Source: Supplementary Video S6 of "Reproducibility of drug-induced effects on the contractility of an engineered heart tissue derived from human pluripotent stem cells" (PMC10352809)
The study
The authors test how reproducible contractile responses to drugs are in three-dimensional engineered heart tissues, and compare these with flat monolayers of the same human stem-cell-derived cardiomyocytes.

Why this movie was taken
It is the control (0 nM verapamil) well of a verapamil dose series on monolayers. iCell Cardiomyocytes2 were cultured in a 24-well plate and electrically paced at 1.25 Hz in Tyrode's solution with 0.6 mM calcium. A single greyscale view was captured with an SI8000 Cell Motion Imaging System, which measures contraction from motion in the video. No fluorescent marker is described. Frame interval and scale are not given; there is no clock or scale bar, and many frames are repeats.

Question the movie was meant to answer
How does the paced monolayer move when no verapamil is present, and how is that motion distributed in time and across the field?

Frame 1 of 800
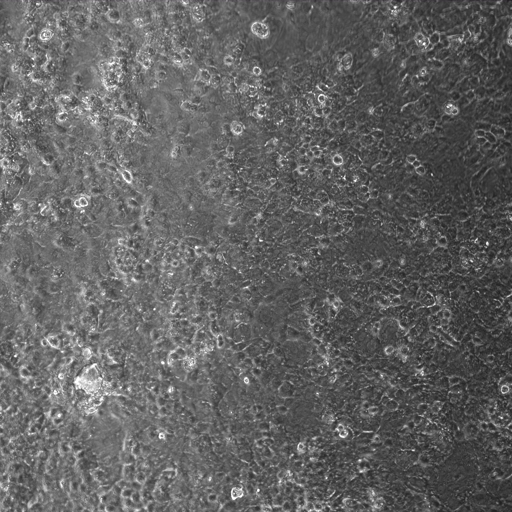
Human iPSC-derived cardiomyocytes form a nearly confluent sheet here, the drug-free control against which verapamil wells will be judged. Phase differences in unlabelled cells make the contrast, so outlines and granular cytoplasm are visible but sarcomeres and calcium are not. In cardiomyocytes generally, each pacing pulse depolarises the membrane and opens L-type calcium channels. The calcium that enters triggers further release from the sarcoplasmic reticulum, myosin pulls on actin, and the cell relaxes as calcium is pumped away. Gap junctions pass excitation between neighbours, so a coupled sheet should shorten almost together, at 1.25 Hz about every 0.8 s. Verapamil blocks the L-type channel; with it absent, this step is intact, although 0.6 mM calcium, below the usual physiological level, probably limits the force.

The sheet is uneven: closely packed, outlined cells alternate with smooth areas that probably hold flatter, well-spread cells. Scattered bright, rounded cells are probably dead or poorly attached and may simply ride on the layer. A dense clump in the close-up, with strands reaching into surrounding cells, could be an aggregate or debris, and may be tugged by its neighbours. One still cannot show whether the cells are relaxed or contracting, so this frame serves only as a positional reference.

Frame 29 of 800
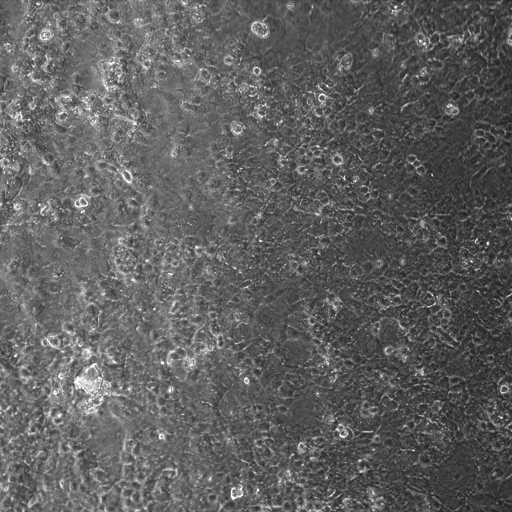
The sheet relaxes from a beat that was already near its peak when the movie opened. Cells move fastest over the first ten or so frames and then ever more slowly, and by frame 29 most of the starting displacement is gone. This is the time course expected as SERCA and the sodium-calcium exchanger clear calcium and cross-bridges detach, although calcium itself is not reported here.

The relaxation has two stages. Cells first retrace most of the stroke, by about frame 13, while many come to lie off to the side of, or beyond, their rest position. They then settle slowly. Neighbours probably relax at different rates and pull on one another as they do so.

The movement is very small: a typical cell shifts by about 0.04% of the field width. It is spread across the field, and the dense clump is carried too, so the clump does not behave as a fixed anchor. Firm attachment to the dish and opposing pulls probably keep the stroke short. The curved folds below the clump's strand and the outline by the granular cell become clearer as the cells relax.

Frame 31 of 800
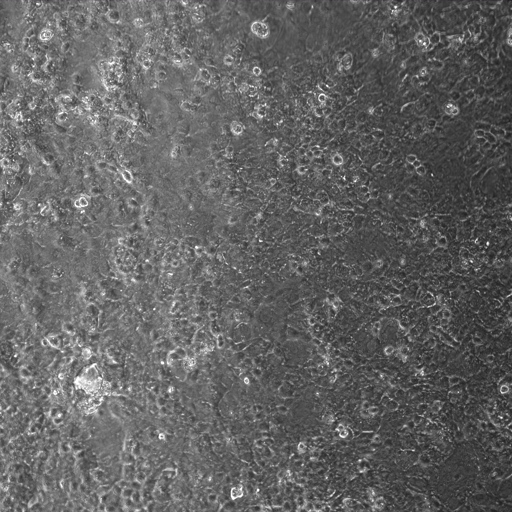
The flat cells and their neighbours are finishing their relaxation. The little displacement left from the beat falls a further step, from roughly a quarter to a sixth of the peak, and continues in the direction of the preceding frames, so this is the tail of relaxation and not the start of another contraction. Most cross-bridges have probably detached, and elastic recoil of the stretched cells and their attachments may supply much of this last movement.

The curved folds below the clump's strand look fainter by frame 31, but the whole field brightens by about 3% at the same step, so that softening does not report a change in the cells. The outline by the granular cell stays visible, as it should if the sheet is still approaching rest.

The remaining shift is too small to see by eye, and it is not confined to the surroundings of the clump: cells across the field settle together.

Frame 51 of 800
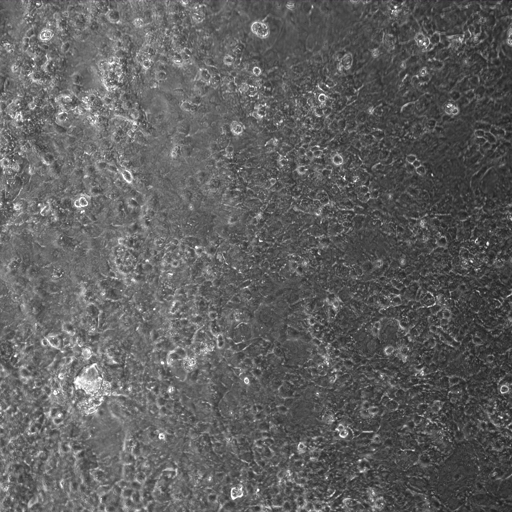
The sheet completes its relaxation by about frame 37 and then rests. The dense clump, its strand, the granular cell and the scattered rounded cells hold their positions to frame 51, and the flat cells between them show only the texture flicker that accompanies small brightness changes. This is mechanical diastole: cytosolic calcium is probably low, few cross-bridges are attached, and the cells wait for the next pulse. Because a beat was relaxing just before, the stillness is a pause between beats and not evidence that pacing failed to capture.

The rest position is steady, with no slow creep or spontaneous twitch before the next stroke, so individual cells are not visibly beating on their own between pulses. In this resting posture the folds below the strand and the rounded outline beneath the granular cell are clear, which helps in recognising the contracted posture, where both are fainter.

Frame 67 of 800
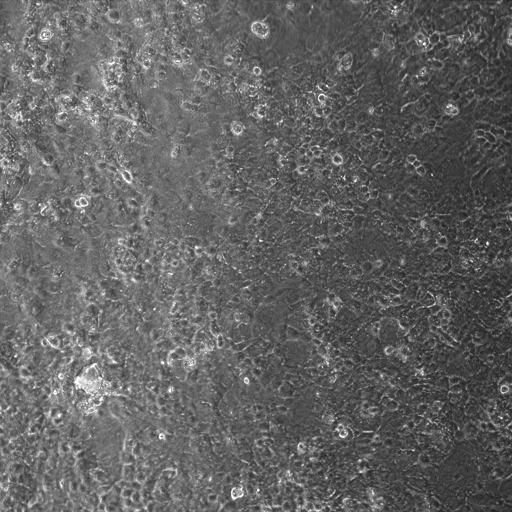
The sheet contracts. Cells leave rest just after frame 55, make about half their stroke by frame 58, peak near frames 61-63, and by frame 67 have begun to relax, with about four fifths of the displacement remaining. A fast stroke followed by a slower return is the mechanical signature of a twitch: in cardiomyocytes generally, L-type calcium entry triggers sarcoplasmic release and cross-bridges attach faster than calcium can be removed.

The peak comes about 60 frames after the one at the start of the movie. If each beat answers one 1.25 Hz pulse, 60 frames are 0.8 s, giving roughly 75 frames per second.

The stroke is tiny, about 0.04% of the field width for a typical cell and about 0.12% for the most mobile 1%, which is why it is hard to see. Neighbouring patches move in different directions, some drawing together and others stretched, so opposing pulls largely cancel and the sheet as a whole does not shift. The clump and the rounded cells are carried with the layer.

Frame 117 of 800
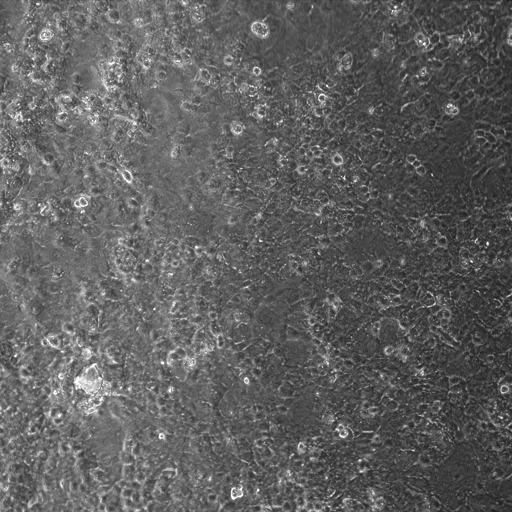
The sheet finishes its beat, rests, and begins the next one. Cells lose about half their displacement by about frame 81, reach near-rest by about 95, and then hold still until about 115. By frame 117 they are moving again, with roughly a quarter of the next stroke made, so this frame catches the onset of a new contraction, about 60 frames after the previous onset. At the 75 frames per second implied by one beat per pulse, relaxation takes about 0.4 s and rest a little under 0.3 s.

That repeat supports one beat for each pacing pulse, with L-type calcium entry strong enough to trigger every contraction even in 0.6 mM calcium. Whether the low calcium weakens each stroke cannot be judged without a higher-calcium comparison.

The flat cells below the strand and the outline beneath the granular cell are crisp from about frame 92, in keeping with the resting posture. The quiet stretch is therefore diastole within a regular cycle, not missed capture.

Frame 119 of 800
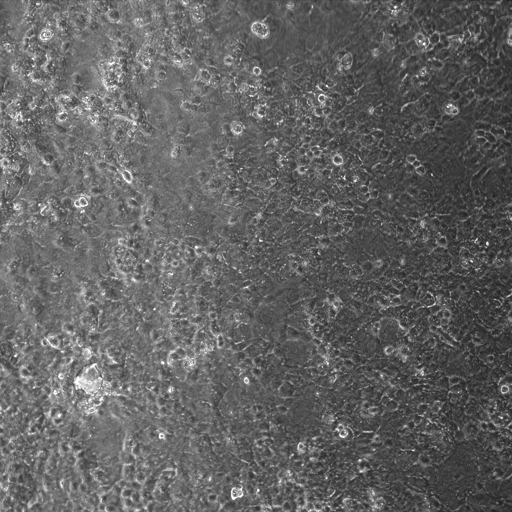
The sheet is in the steepest part of a contraction. Across the field, cells advance from about a quarter to about three quarters of their full stroke in these two frames, the fastest movement of the cycle and nearly twice the fastest speed of relaxation. At about 75 frames per second the step lasts some 27 ms. Cross-bridges are probably being recruited quickly as released calcium floods the myofibrils of most cells at once.

All parts of the field start within about one frame of each other, with no wave crossing the layer. That is what pacing together with gap-junction coupling should give; in comparable sheets excitation travels at about 0.2 m/s (PMC7511828), too fast to follow here.

The clump, the granular cell and the rounded cells shift by a fraction of a cell diameter, so they appear fixed by eye. The folds below the strand fade, partly as the flat cells change posture and partly because the whole field brightens by about 3%.

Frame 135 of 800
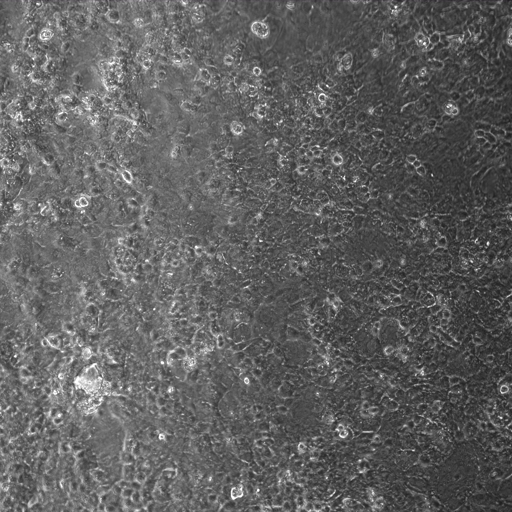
The sheet reaches peak contraction at about frames 121-123 and then relaxes. By frame 135 the cells have undone nearly all of the movement along their original stroke, yet a typical cell is still displaced by about 70% of its peak, now in another direction, and over a third of the well-moving spots lie on the far side of rest. The beat is therefore two-stage: a fast shared stroke, then a slower rearrangement.

Cells that stay contracted a little longer are probably pulling on neighbours that have already relaxed. Monolayers of such cardiomyocytes on glass or plastic are known to contract in this multiphasic way although their action potentials are alike, whereas detached or soft-substrate sheets twitch simply (PMC9299844). Firm, uneven attachment and differences between cells are the proposed causes.

The folds below the strand sharpen at about frame 127 and the outline beneath the granular cell becomes clearer, as the flat cells leave the contracted posture. This change belongs to the beat.

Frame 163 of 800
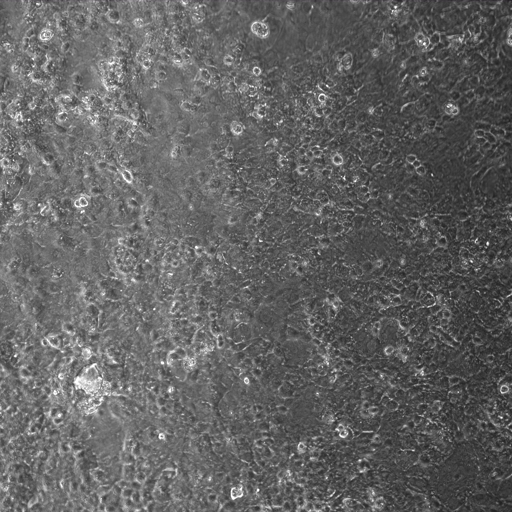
The sheet passes through the second, slower stage of relaxation and comes to rest. A typical cell falls from about 70% of its peak displacement at frame 135 to a quarter at about 149 and is almost still by about 157. From there to frame 163 it rests. At about 75 frames per second, relaxation from peak to near-rest takes about 0.4 s, several times longer than the stroke.

This slow tail probably combines falling calcium, late detachment of cross-bridges in the longest-contracting cells, and elastic recoil of the neighbours they had stretched. Movement alone cannot divide these contributions.

The curved folds below the strand and the outline beneath the granular cell stay clear to frame 163 because they are features of the later relaxation and of rest. Their persistence marks diastole, and does not argue against the beat just seen. The clump, the granular cell and the rounded cells return with the rest of the layer.

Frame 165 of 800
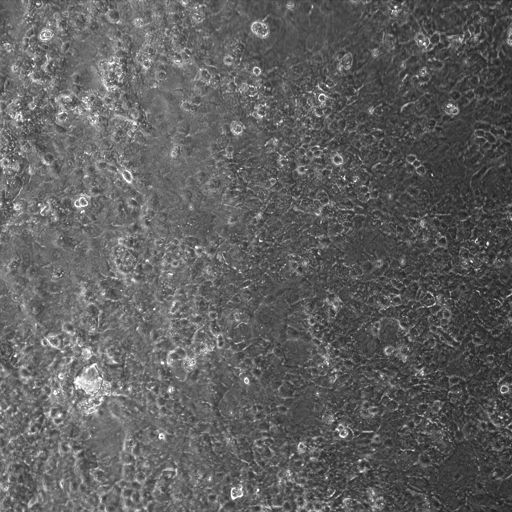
The sheet rests between beats. The clump, its strand, the granular cell and the rounded cells keep their positions, and no cell visibly pulls on its neighbours or springs back. The pause follows a completed relaxation, so the cells are in mechanical diastole, probably with low cytosolic calcium and few attached cross-bridges, about ten frames before the next stroke would be due at the 60-frame interval seen so far.

The flat cells below the strand lose a little fine texture, but the whole field dims by about 3% at the same step. That flicker changes apparent crispness everywhere without moving any cell, and should not be read as contraction.

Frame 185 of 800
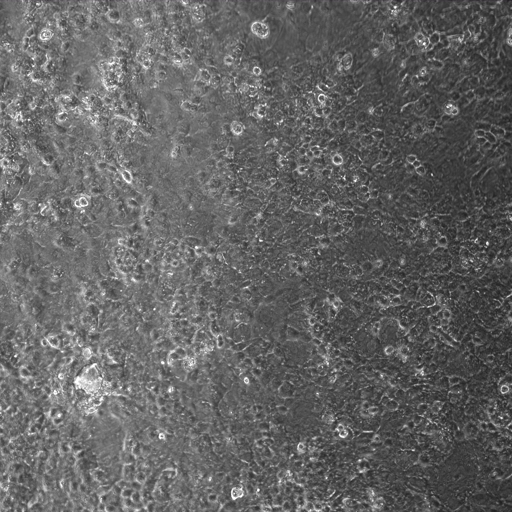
The sheet rests until about frame 175, contracts, and at frame 185 has just passed its peak. Half the stroke is complete at about frame 178, 60 frames after the previous upstroke, and the peak follows at about 183. The constant interval is what one contraction per pacing pulse should give, with each pulse finding the cells recovered.

The clump's lower lobe changes and the outline beneath the granular cell becomes less distinct, as in the contracted posture at the start of the movie. Patches a few cells wide move in different directions, so contracting groups draw together while the areas between them are stretched. In a sheet fixed to a dish, shortening in one place must be paid for by lengthening nearby; poorly aligned myofibrils, typical of stem-cell-derived cardiomyocytes, probably add to this patchwork.

The clump's core and the rounded cells shift with the layer, each by far less than a cell width.

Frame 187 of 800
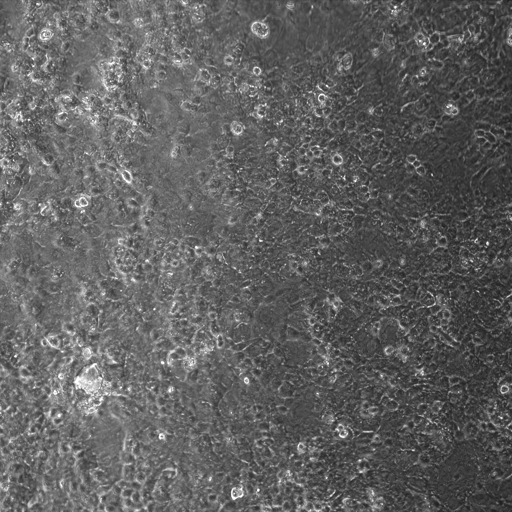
The sheet begins to relax. Across the field, cells give back about a tenth of their peak displacement in these two frames, about 27 ms at 75 frames per second, mostly by retracing the stroke. The turnaround from shortening to relaxation is quick, with no plateau longer than a few frames, so force-bearing cross-bridges probably start to decline soon after they peak as calcium is taken back up.

The clump, its strand, the granular cell and the small rounded cells appear unmoved by eye because the step is a very small fraction of a cell width. The clump's lower lobe and the flat cells beneath the strand look slightly smoother, but the whole field also dims by about 3%, so that change is not a measure of relaxation.

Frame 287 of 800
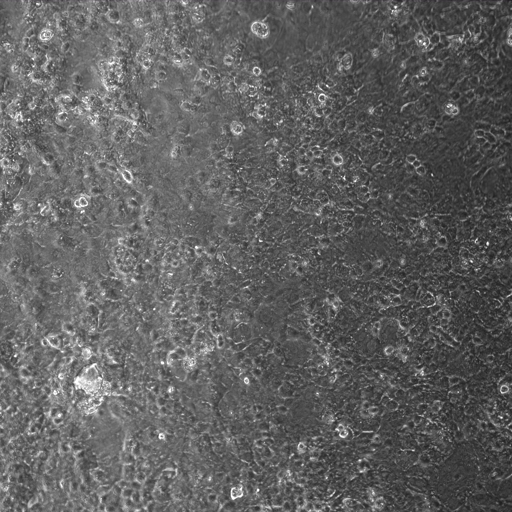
The sheet completes one beat, makes another, and rests. It relaxes from frame 187 to about 215, stays still to about 235, contracts with half the stroke made at about 238 and a peak near 243, and relaxes again, so that frame 287 falls in diastole. The upstroke again comes 60 frames after the last, and its peak displacement matches the earlier beats.

This steadiness says that calcium handling recovers fully within each 0.8 s cycle: an incompletely refilled sarcoplasmic store or weakened L-type entry would be expected to make successive strokes shrink or alternate, and neither occurs.

The curved folds below the strand and the outline beneath the granular cell are clearer at frame 287 than at 187 because 187 was close to peak contraction and 287 is at rest. They come and go with the beat. The clump, the strand and the rounded cells return to the same places, with no progressive drift or rounding up, so the layer stays attached.

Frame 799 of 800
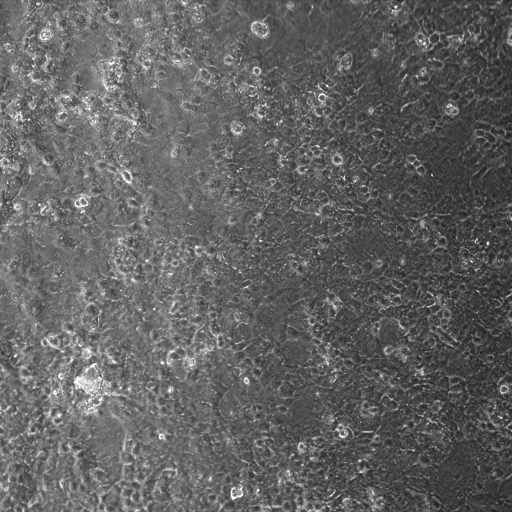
The sheet beats nine more times, with upstrokes near frames 298, 358, 418, 478, 538, 598, 658, 718 and 778. The intervals stay within about 0.2 frame of 60 and the peak displacement varies by only a few per cent, with no missed, extra or alternating beats. Nine beats in succession at this interval fit faithful one-to-one capture at 1.25 Hz, at about 75 frames per second, so without verapamil L-type calcium entry remains sufficient for every beat even in 0.6 mM calcium.

Frame 799 lies in the slower stage of the last relaxation, about 16 frames after its peak: the original stroke is mostly undone, but a typical cell is still displaced by about 60%. It therefore resembles the resting posture of frame 287 without being at rest.

Each beat repeats the same local pattern of movement and returns cells to the same rest position. The clump, its strand, the granular cell and the rounded cells show no lasting shortening or detachment, so there is no sign of fatigue or contracture.

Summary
The drug-free sheet of human stem-cell-derived cardiomyocytes beats regularly throughout. The movie opens near the peak of one contraction and contains 13 further upstrokes, 60 frames apart to within about 0.2 frame. If each beat answers one 1.25 Hz pulse, 60 frames are 0.8 s and the file runs at about 75 frames per second. In such cells generally, L-type calcium entry triggers sarcoplasmic release, myosin shortens the cell, and calcium removal relaxes it; calcium is not imaged here.

Each stroke takes about 0.1 s, relaxation about 0.4 s, and rest a little under 0.3 s. Movement is hard to see: a typical cell shifts by about 0.04% of the field width, and the most mobile 1% by about 0.12%. Stroke size varies by only a few per cent between beats, and no lasting shortening, detachment or contracture appears.

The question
In time, motion without verapamil is a fast stroke, a two-stage relaxation and a still diastole, repeated without missed or extra beats. Across the field, all regions start within about one frame of each other and no wave is resolved, as expected of a paced, coupled sheet. The motion is widespread but patchy: neighbouring groups move in different directions, some drawing together while the areas between stretch, so the sheet as a whole barely shifts. The companion movie at 100 nM verapamil shows roughly half the displacement and an uneven rhythm of three beats per 120 frames. With one field per dose, this is only suggestive of a drug effect. Stroke size in micrometres and force remain unknown.

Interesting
Relaxation does not simply reverse the stroke. About 0.2 s after the peak, the original movement is nearly undone, yet cells remain displaced in other directions, and over a third of the well-moving spots lie beyond rest. Longer-contracting cells probably pull on relaxed neighbours; multiphasic contraction is known in monolayers on rigid dishes and disappears when sheets are detached (PMC9299844). Confidence in the pattern is high, in the cause moderate. Repeating the recording on a soft gel, with calcium imaging, would test it.

The dense clump is not a fixed anchor. Its core moves about as far as a typical cell, while its lower lobe and the adjoining folds move less. It could be passive material carried by the layer, or contain beating cells. Calcium imaging would separate these. Smooth, flat areas move nearly as much as packed ones, so they are coupled to the beat, though they could be non-myocytes pulled by neighbours; troponin and vimentin staining would tell.

Scattered bright, rounded cells move with each beat, most by a similar amount to the sheet, and return to the same places. They are therefore attached, though some may be dead cells lodged on the layer. A viability dye and gentle washing would test this, and removing them would show whether they bias motion measurements.

